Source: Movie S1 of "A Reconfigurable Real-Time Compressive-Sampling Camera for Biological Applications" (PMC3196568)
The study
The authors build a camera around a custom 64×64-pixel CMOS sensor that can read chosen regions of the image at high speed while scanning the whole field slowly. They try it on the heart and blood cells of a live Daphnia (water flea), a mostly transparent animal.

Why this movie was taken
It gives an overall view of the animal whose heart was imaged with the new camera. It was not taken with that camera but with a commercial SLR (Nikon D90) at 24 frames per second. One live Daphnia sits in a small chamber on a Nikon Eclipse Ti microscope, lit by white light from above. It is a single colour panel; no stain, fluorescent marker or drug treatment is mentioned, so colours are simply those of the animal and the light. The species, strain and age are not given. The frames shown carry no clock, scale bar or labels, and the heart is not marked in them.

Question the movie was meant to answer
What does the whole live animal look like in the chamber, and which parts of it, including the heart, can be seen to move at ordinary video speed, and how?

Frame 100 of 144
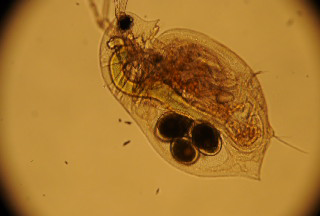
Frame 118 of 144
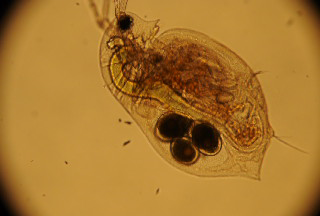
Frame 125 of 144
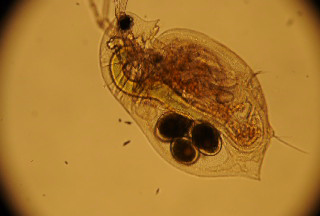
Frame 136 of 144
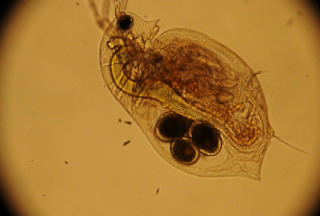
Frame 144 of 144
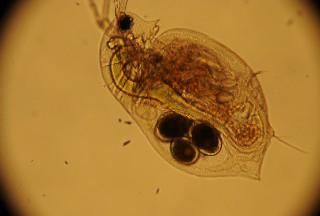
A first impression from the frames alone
A sudden shift of the whole gut ends the waves and leaves the front midgut in a new position. At about 4.6 s nearly the whole gut and the postabdomen outline shift within about two frames. The front midgut then slides ventrally until about 5.3 s and stays there, and the waves are not seen again. The shift comes about 0.9 s after the last hind wave before it started, when that wave would be due beside the heart, so it could be that wave turning into a contraction of the entire tube. Because the postabdomen moves too, a contraction of trunk muscles is an equal candidate. The eggs and carapace stay fixed, so the chamber or camera did not move. No faeces are seen leaving.

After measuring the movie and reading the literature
Sudden gut jerk ends a flea's gut waves
In one water flea, squeezing waves that had been running forward along the gut stopped when most of the gut and the tail region jerked almost together, and the midgut then lay still for the last half-minute's worth of frames (about 30 frames) of the clip.

What cannot be tested comes first. The clip holds one event in one animal, ends 31 frames after it, resolves no muscle and shows no faeces. Cause and function therefore stay open.

What is seen is clear. Squeezing waves run forwards along this flea's gut, from hindgut to head. Before the event, all 4 of 4 waves followed on the dorsal wall reached the heart. Around frame 112 much of the gut wall and the postabdomen jerk almost together. Of 50 sampled wall points, 26 beat their own earlier top speed; the same count in 97 earlier windows never exceeded 8. The shifts are only 0.3-0.7 pixel, but a free egg, the carapace and dirt stay still. The other 24 points, including the dorsal wall beside the heart, do not stand out, so this is not quite the whole gut.

Two midgut waves were in flight and neither completed its passage. Motion beside the heart then falls to 0.011 pixel, against at least 0.22 in every earlier window of equal length. Small postabdomen pulses go on at frames 125 (weak) and 138. A pause and a lasting stop cannot be told apart.

The new resting position claimed by the first reader is doubtful. Afterwards the front gut is narrowed by 0.56 pixel, about as much as during an earlier wave but sustained; its dorsal wall moved in while the ventral wall returned. That dorsal wall was already well inward at frame 1.

Which part moved first? All four of the earliest wall points lie on the postabdomen, two frames ahead of most of the gut, but two midgut points follow only one frame later. Against a purely muscular cause, a gut wave was due beside the heart at about frames 111-117, as the first reader suspected; my draft had this wrong. I favour a brief trunk or postabdomen contraction joined by a change in gut tone (about 45%). A contraction of the gut alone (25%) and a wave turning into a contraction of the tube (15%) remain open. The limbs pause too, but an equal pause came earlier without a jerk.

Times in seconds are unsafe: at 24 frames per second the heart would beat at 11.5 Hz, against about 5 Hz in the paper's own recording.

The paper's searched text and Figures 10, 12 and 13 show no gut motion. The nearest opened result is a hind-end contraction tugging the hindgut in chick embryos. What is left as new is a single instance in Daphnia, worth a longer film but no more than that.

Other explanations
(1) Contraction intrinsic to the gut, pulling on the postabdomen: for, ventral wall inward 0.6-0.8 px and net narrowing 0.41 in the loop at frames 114-122, and later silence; against, postabdomen outline earliest and dorsal wall by the heart barely moves. About 25%.
(2) The travelling wave itself becoming a contraction of the tube (first reader's idea): for, that wave was due by the heart at about 111-117 and its dent never formed; against, onsets are nearly simultaneous from head to postabdomen, and with a wave period of about 25 frames such a coincidence is not rare. About 15%.
(3) Trunk-muscle tug with an unrelated pause in the waves: for, one-sided displacement; against, 0 of 2 waves in flight completed. About 11%.
(4) Roll or focus change: still eggs and carapace, lasting wave loss argue against. About 3%.
(5) Codec, drift or splice: controls in checks argue against. About 1%.

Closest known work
Nearest paper opened: PMC10245550 (passages), chick embryo gut. Same: travelling waves, then an acute contraction at the hind end that tugs the whole hindgut at once. Different: vertebrate embryo, waves run towards the cloaca, and the tug has little other effect on hindgut waves. Left as new: one instance in Daphnia where forward-running midgut waves are lost at the tug.
PMC2933646 (opened by keyword): local peristalsis in Drosophila larval midgut; no whole-gut jerk in the passage returned.
PMC8241664 (opened passages): counts heart, limb and postabdominal claw movements in Daphnia magna; no gut motility in the passages returned.
PMC4244571 (abstract only, not opened): Drosophila larval defecation as a sequence of hindgut and sphincter contraction.
Older literature on forward-running gut waves and anal water intake in Daphnia is recalled, not verified.

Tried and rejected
Whole-frame difference does not reveal the event, so local tracking was used; wall-normal tracking was added. Limb pause as a marker: rejected, an equal gap occurs at 20-39. Codec, drift, duplicates: not supported. My draft claim that the next wave was due at 122 was wrong. Lasting new gut position: not supported, as the dorsal wall began the movie similarly inward. Repeat in S2: not resolvable. Ten searches found no Daphnia gut-motility paper. Tests that could not be run: recurrence, muscle tracking, expulsion of faeces.

